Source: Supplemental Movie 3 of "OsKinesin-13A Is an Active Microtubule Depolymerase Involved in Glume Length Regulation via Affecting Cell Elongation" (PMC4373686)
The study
The authors characterise sar1, a rice mutant with small, round grains that carries a mutation in OsKinesin-13A. This gene encodes a member of the kinesin-13 family, a family involved in regulating microtubule dynamics. They examine organ and cell size, cell walls, microtubules, and the protein's biochemistry and location.

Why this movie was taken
It is one of two wild-type movies (1 and 3), made for comparison with two sar1 movies (2 and 4). It shows living wild-type root cells (cultivar Zhonghua 11 is the study's wild type) from a transgenic plant expressing EGFP-tagged rice α-tubulin, so microtubules appear green. Root tips from one-month-old plants were kept in buffer and imaged by spinning disk confocal microscopy; most cells analysed were at the late elongation or differentiation stage. Single panel. Blue arrowheads mark the position of selected microtubules; red arrowheads, when present, track their plus ends. The printed clock (minutes:seconds) runs from 00:00 to 02:00 over 184 frames, roughly 0.65 s apart if evenly spaced. Scale bar 5 µm.

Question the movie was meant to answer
How do the ends of individual microtubules behave over time in a wild-type root cell?

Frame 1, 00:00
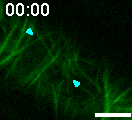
This wild-type root cell carries a cortical microtubule array, a layer of polymers made of α/β-tubulin just under the plasma membrane, made visible here by EGFP-α-tubulin built into the lattice. In plant cells generally, cortical microtubules guide cellulose synthase and so bias the direction in which the wall yields. Plants lack a centrosome, so the array is shaped by dispersed nucleation, severing, bundling at shallow encounters, and dynamic instability: GTP-tubulin adds at plus ends, and loss of the protective GTP cap triggers shrinkage (catastrophe) until rescue. Kinesin-13s elsewhere can promote depolymerisation by bending protofilaments at microtubule ends, so the wild-type movie gives the baseline for judging what the sar1 mutation alters.

At the start, the cell holds a partly ordered array. Several brighter strands run roughly parallel, probably bundles of overlapping microtubules, while fainter, thinner filaments, probably single microtubules or small bundles, cross them at steep angles, including one beside the upper arrowhead. Strands also converge on a thick bundle near the scale bar. The dark areas may lie outside the focal plane rather than lack microtubules. The arrowheads mark two places to follow, but one frame cannot reveal polarity or whether an end is growing, pausing or shrinking.

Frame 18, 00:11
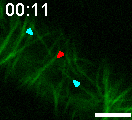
The followed microtubule is probably growing toward the upper arrowhead. A thin filament runs past the lower arrowhead and, by 00:11, reaches just beyond the steep strands between that arrowhead and the bright bundle, about 0.5 µm further than at 00:03. GTP-tubulin adding to a capped plus end would produce this slow gain. The authors' plus-end mark steps about 1.5 µm toward the upper arrowhead between 00:09 and 00:11, but the visible end makes no such jump and now lies behind the mark, so the step reflects when the mark was moved rather than a sudden change in length. A second filament, from the upper arrowhead to just short of the bundle, stays intact and is probably a different microtubule.

Catastrophe is visible elsewhere. A curved thin filament between the bundle and the strand crossing near the upper arrowhead is lost from its bundle end between about 00:05 and 00:11, some 2 µm at over 20 µm/min. Loss sweeping along the filament fits protofilaments peeling apart better than a focus change. The thicker strands persist, so turnover is local; whether kinesin-13 helps is not tested.

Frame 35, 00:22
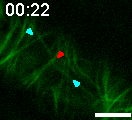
The followed microtubule keeps growing toward the bright bundle. Its end advances about 0.9 µm between 00:11 and 00:22, close to 5 µm/min, and now lies about half a micrometre short of the bundle, so the segment from the lower arrowhead becomes longer and more continuous. The mark stays in one place throughout, but the end does not, so the stationary mark is not a pause. This rate is a little below the 7.4 µm/min reported for plus ends in wild-type Arabidopsis cotyledon cells [PMC5443160] and suits steady tubulin addition. The separate filament from the upper arrowhead still ends close to the bundle without shortening.

Beside the bundle, a faint parallel strand shrinks by roughly 3 µm between about 00:06 and 00:20, near 12 µm/min, which fits a neighbouring microtubule in catastrophe while the bundle itself persists. At the thick bundle near the scale bar, a new short strand begins to extend at an angle from about 00:10 to 00:20, probably a microtubule growing out from the bundle.

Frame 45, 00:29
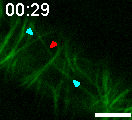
The followed microtubule's growing end reaches the bright bundle. The gap of about half a micrometre left at 00:22 closes by 00:29, and the filament from the lower arrowhead now joins the bundle at a steep angle. The bundle's brightness hides whether the tip stops or slips past. In other plant cells, such steep encounters can end in crossover or catastrophe; no shortening follows here by 00:29.

The mark disappears at about 00:26 and returns by 00:29 about 1.7 µm closer to the upper arrowhead. The lattice does not shorten or lengthen by that much in two or three seconds, and the new mark lies ahead of the visible end, so it probably anticipates growth rather than recording a jump. The thin filament from the upper arrowhead to the bundle is unchanged, as expected of a separate microtubule.

The angled strand at the thick bundle near the scale bar continues to lengthen, so more than one end in the field is adding tubulin. The framework of bundles persists.

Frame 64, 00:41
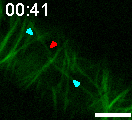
The followed microtubule has crossed the bright bundle and is growing on its far side. By 00:35 a short stub shows on the upper-arrowhead side, and by 00:41 it extends about 0.8 µm beyond the middle of the bundle. Growth here, near 3 µm/min, is somewhat slower than before the encounter, though the bundle blurs the tip. Crossing at a steep angle leaves the lattice intact, so contact with the bundle did not trigger catastrophe.

The authors' mark has not moved since 00:29, yet the end advances beneath it, so the fixed mark does not show a pause. The filament signal running from the upper arrowhead to the bundle belongs to a neighbouring microtubule that was there before this end arrived. The segment from the bundle to the lower arrowhead persists as the growing microtubule's own lattice, with its plus end pointing toward the upper arrowhead.

The thicker bundles stay in place, so the array's framework outlasts these changes at individual ends.

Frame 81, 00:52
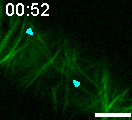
The followed microtubule is growing steadily beyond the bright bundle. Its end gains about 1 µm between 00:41 and 00:52, near 5 µm/min, and now lies roughly 1.8 µm past the bundle on the way to the upper arrowhead. The mark holds until 00:51 and is gone at 00:52, but the end advances throughout, so there was no 20 s pause. Continued addition at this rate implies that the plus end has kept its GTP cap after the crossing.

The new lattice runs beside the older filament from the upper arrowhead, only about half a micrometre away, so the two look like one line in most single frames. The thin filament seen from the upper arrowhead to the bundle at 00:52 is that older neighbour, not sudden regrowth. In other plant cells, closely aligned microtubules may become bundled, but here they remain distinguishable.

The dimmer segment toward the lower arrowhead at 00:52 is probably noise or focus, since that lattice has been continuous up to now. The thicker bundles remain.

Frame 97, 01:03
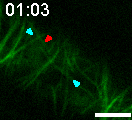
The followed microtubule continues to grow toward the upper arrowhead, more slowly than before. Its end gains about 0.6 µm between 00:52 and 01:03, near 3.5 µm/min, and no loss of its lattice is visible. The mark returns by 00:54 about 1.1 µm further toward the upper arrowhead and then holds through 01:03, while the end beneath it keeps advancing gradually. The step is therefore a matter of marking, not of rapid depolymerisation.

Two thin filaments now run side by side between the bright bundle and the upper arrowhead: the neighbour, which spans that stretch, and the growing microtubule, whose tip is still short of the strand crossing near the arrowhead. A short strand also angles away from the neighbour's end on the upper side of the bundle, and may be another microtubule meeting it. The segment from the bundle to the lower arrowhead is clear again from 00:58 to 01:01, as expected if the growing lattice is continuous back to that side. The framework of bundles persists.

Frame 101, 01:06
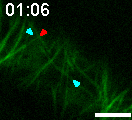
The followed microtubule shows no resolvable change in length over these three seconds. Its end moves by no more than about 0.2 µm between 01:03 and 01:06, which at this signal level could be slow growth or the start of a pause. The mark steps about 1.1 µm closer to the upper arrowhead by 01:06, but the lattice neither clears nor extends by that amount, so neither catastrophe nor a burst of growth occurred.

The thin filament running between the new mark and the bright bundle is mainly the neighbouring microtubule, with the followed one beside it, which is why signal remains on both sides of the step. Since 00:03 the followed end has advanced about 4.5 µm, averaging just over 4 µm/min, a plausible rate for a plant plus end. Its direction, from the lower arrowhead across the bundle toward the upper one, also makes this the likely plus end. The surrounding bundles persist.

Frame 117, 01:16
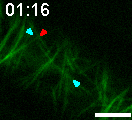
The followed microtubule has probably paused. After about a minute of growth, its end gains only about 0.1 µm between 01:06 and 01:16, so tubulin addition and loss are nearly balanced at the tip. The mark also stays in place, but it lies ahead of the visible end; the pause is shown by the lattice itself.

The end stops short of the strand that crosses near the upper arrowhead. In other plant cells, steep encounters can end in crossover or catastrophe, but this tip has not clearly made contact, so an obstacle is only a guess; a weakening GTP cap or a local change in tip-binding proteins could also slow it.

Two thin, parallel filaments are now visible between the bright bundle and the upper arrowhead, the neighbour and the followed microtubule, and both persist. Alongside, a new strand on the upper side of the bundle has begun to lengthen from about 01:04, so tubulin is still being added at other ends. The bundled framework persists.

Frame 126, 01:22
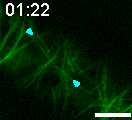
The followed microtubule remains paused. Its end has gained only about 0.3 µm since 01:05, far less than the 4 to 5 µm/min at which it grew earlier, and it has not lost lattice either. A pause this long, nearly 20 s, means that the tip is protected from depolymerisation without adding much tubulin.

The mark holds through 01:21 and is gone at 01:22. At that moment a thin filament runs almost to the upper arrowhead, but this is the neighbouring microtubule, which has spanned the stretch throughout, so it does not show renewed growth. The two filaments are clearest at 01:21 and 01:22, lying about half a micrometre apart, with the followed end stopping short of the neighbour's far end.

Elsewhere, thin strands near the lower arrowhead continue to extend, so the pause belongs to this end rather than to tubulin supply across the field. The thicker bundles persist.

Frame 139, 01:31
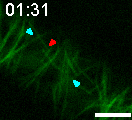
The followed microtubule undergoes catastrophe at about 01:27 to 01:29, ending a pause of some 22 s. Its end then retreats from near the upper arrowhead, losing about 0.8 µm by 01:31, and is still shortening. Rapid loss after a pause is what loss of the protective GTP cap would produce, with protofilaments peeling apart. The mark returns at 01:23, about 1.9 µm back from its last position, before the lattice shortens, so it anticipates the retreat. The neighbouring filament stays intact, which leaves signal across the vacated stretch.

The same microtubule also loses lattice at a second place. Between 01:23 and 01:31 a gap opens where it crosses the steep strands beside the lower arrowhead and spreads toward that arrowhead, while the stretch from those strands to the bright bundle remains. Severing at the crossover, followed by depolymerisation from the new plus end on the arrowhead side, would explain this; in Arabidopsis, katanin cuts at crossovers and the lagging half is largely lost this way [PMC10095862]. A focus change in the hazy signal there is not excluded.

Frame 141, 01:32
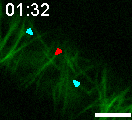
The followed microtubule goes on shrinking toward the bright bundle. In this second its end slips back only a few tenths of a micrometre, as part of a continuous retreat that began at about 01:28. The mark jumps about 1.5 µm by 01:32, to beside the bundle, but the end has not yet reached that point, so the jump should not be read as a loss of that size in one second, nor the fixed mark from 01:23 to 01:31 as a pause.

The neighbouring filament still joins the upper arrowhead region to the bundle, so depolymerisation is confined to one of two microtubules lying about half a micrometre apart. Tubulin concentration and most soluble factors are shared by both, which suggests that the difference lies at the ends, for example in the GTP cap. The thicker bundles persist.

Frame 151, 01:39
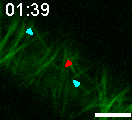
The followed microtubule depolymerises back to the bright bundle. Its end retreats without an evident pause from 01:32 and reaches the bundle at about 01:38, losing about 1.8 µm in some 7 s, close to 16 µm/min. This is about four times its earlier growth rate and near the 18.7 µm/min reported for shrinking plus ends in wild-type Arabidopsis cells [PMC5443160]. The mark steps past the bundle to the lower-arrowhead side by 01:39, ahead of the visible end.

What remains of this microtubule is a short fragment, from the bundle to the steep strands. Beyond those strands, the path to the lower arrowhead is no longer distinct, as expected if the lattice was cut or lost there earlier. The thin filament from the upper arrowhead to the bundle persists as the surviving neighbour, and a companion strand alongside the bundle continues to lengthen. Loss is therefore local, with growth and shrinkage side by side.

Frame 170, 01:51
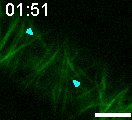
The followed microtubule finishes depolymerising through the bright bundle. The fragment on the lower-arrowhead side shortens from 01:39 and vanishes among the steep strands by about 01:44, so the retreat from near the upper arrowhead covered at least 4 µm in about 15 s, near 16 µm/min, without visible rescue. By 01:51 the path from the bundle to the steep strands is empty, direct evidence that this lattice was lost. The mark holds through 01:42 and is gone by 01:45.

A bright strand still slopes toward the lower arrowhead at 01:51, but it lies beside the vacated path and was present before the retreat, so it is probably a separate bundle rather than a stabilised remnant. A thin piece beyond the lower arrowhead remains and could be the far part of the original microtubule.

The neighbour from the upper arrowhead to the bundle persists. By about 01:44 the companion strand runs clearly alongside the bundle, having grown about 3 µm since 01:04, near 4 µm/min. The framework therefore gains one microtubule as it loses another.

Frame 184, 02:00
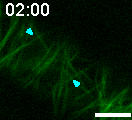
The followed microtubule does not regrow by the end. The path between the bright bundle and the steep strands stays empty from 01:51 to 02:00, so no rescue is shown, while the neighbour from the upper arrowhead to the bundle still persists.

Other ends are growing. A thin strand crossing next to the lower arrowhead, clear from about 01:54, is the front of a microtubule that has extended steadily since about 00:30, near 3 µm/min, rather than one that appeared in a few seconds. A second thin strand, entering from the thick bundle near the scale bar, extends past the leftover piece beyond the lower arrowhead at a similar rate. Both cross other strands without an evident catastrophe.

Overall, the followed end shows dynamic instability in this wild-type cell: about a minute of growth near 4 µm/min through a steep crossing, a pause of some 22 s, then catastrophe and shrinkage about four times faster. Bundles persist while single microtubules come and go. The movie does not test OsKinesin-13A's part in this.

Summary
The cortical array of this wild-type root cell pairs lasting bundles with thin microtubules whose ends grow or shrink within seconds. In general, plus ends grow while GTP-tubulin caps them and shrink rapidly once the cap is lost.

The followed microtubule extends from the lower arrowhead toward the upper one. From 00:03 to 01:05 its end advanced about 4.5 µm, averaging just over 4 µm/min, and crossed the bright bundle at about 00:29 to 00:35 without catastrophe. It then nearly stopped for about 22 s. At 01:27 to 01:29 it underwent catastrophe and retreated at about 16 µm/min, passing back through the bundle at 01:38 and vanishing among the steep strands by 01:44. The vacated path stayed empty to 02:00.

The authors' marks move in steps and often run ahead of the end, so fixed marks are not pauses and jumps are not bursts. A neighbouring filament about half a micrometre away stayed intact throughout. Most thick bundles persisted, so turnover was local.

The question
The movie answers this well for one end: slow growth through a crossing, a long pause, then catastrophe and shrinkage about four times faster, with no rescue by 02:00. In wild-type Arabidopsis cotyledon cells, plus ends average 7.4 µm/min growing and 18.7 µm/min shrinking [PMC5443160], so growth is slower here and shrinkage similar, although species and cell type differ.

The growing and shrinking lattice itself supports this, not only the marks. Other filaments behave alike: a curved one is lost at over 20 µm/min by 00:11, and thin strands near the lower arrowhead grow at about 3 to 4 µm/min. Polarity is inferred from the speeds and the authors' label, since no plus-end protein is imaged. One followed end cannot give typical frequencies, and OsKinesin-13A's role is untested here.

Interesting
1. A gap opens where the followed microtubule crosses steep strands beside the lower arrowhead (01:23 to 01:31), before the shrinking end gets there. Severing at the crossover, with loss of the lagging half from its new plus end, would explain it [PMC10095862]. Confidence is moderate for the gap, low for severing because of haze; labelled katanin or a katanin mutant would test it.

2. A strand angled away from the thick bundle near the scale bar is absent at 00:00, first shows between about 00:10 and 00:20, and grows to about 01:15, near 3.5 µm/min. This suits plus-end growth, perhaps after branched nucleation on the bundle. Confidence is high for extension, low for nucleation; co-imaging a γ-tubulin complex marker would test it.

3. A strand alongside the central bundle shrinks by about 3 µm between 00:06 and 00:20, near 12 µm/min, and a strand regrows along the same path from 01:04 to 01:44, near 4 µm/min. Bundles may lose and regain members while their paths persist. Confidence is moderate; whether it is the same microtubule is unknown. Photobleaching with a MAP65 bundling marker could tell whether it truly joins the bundle.

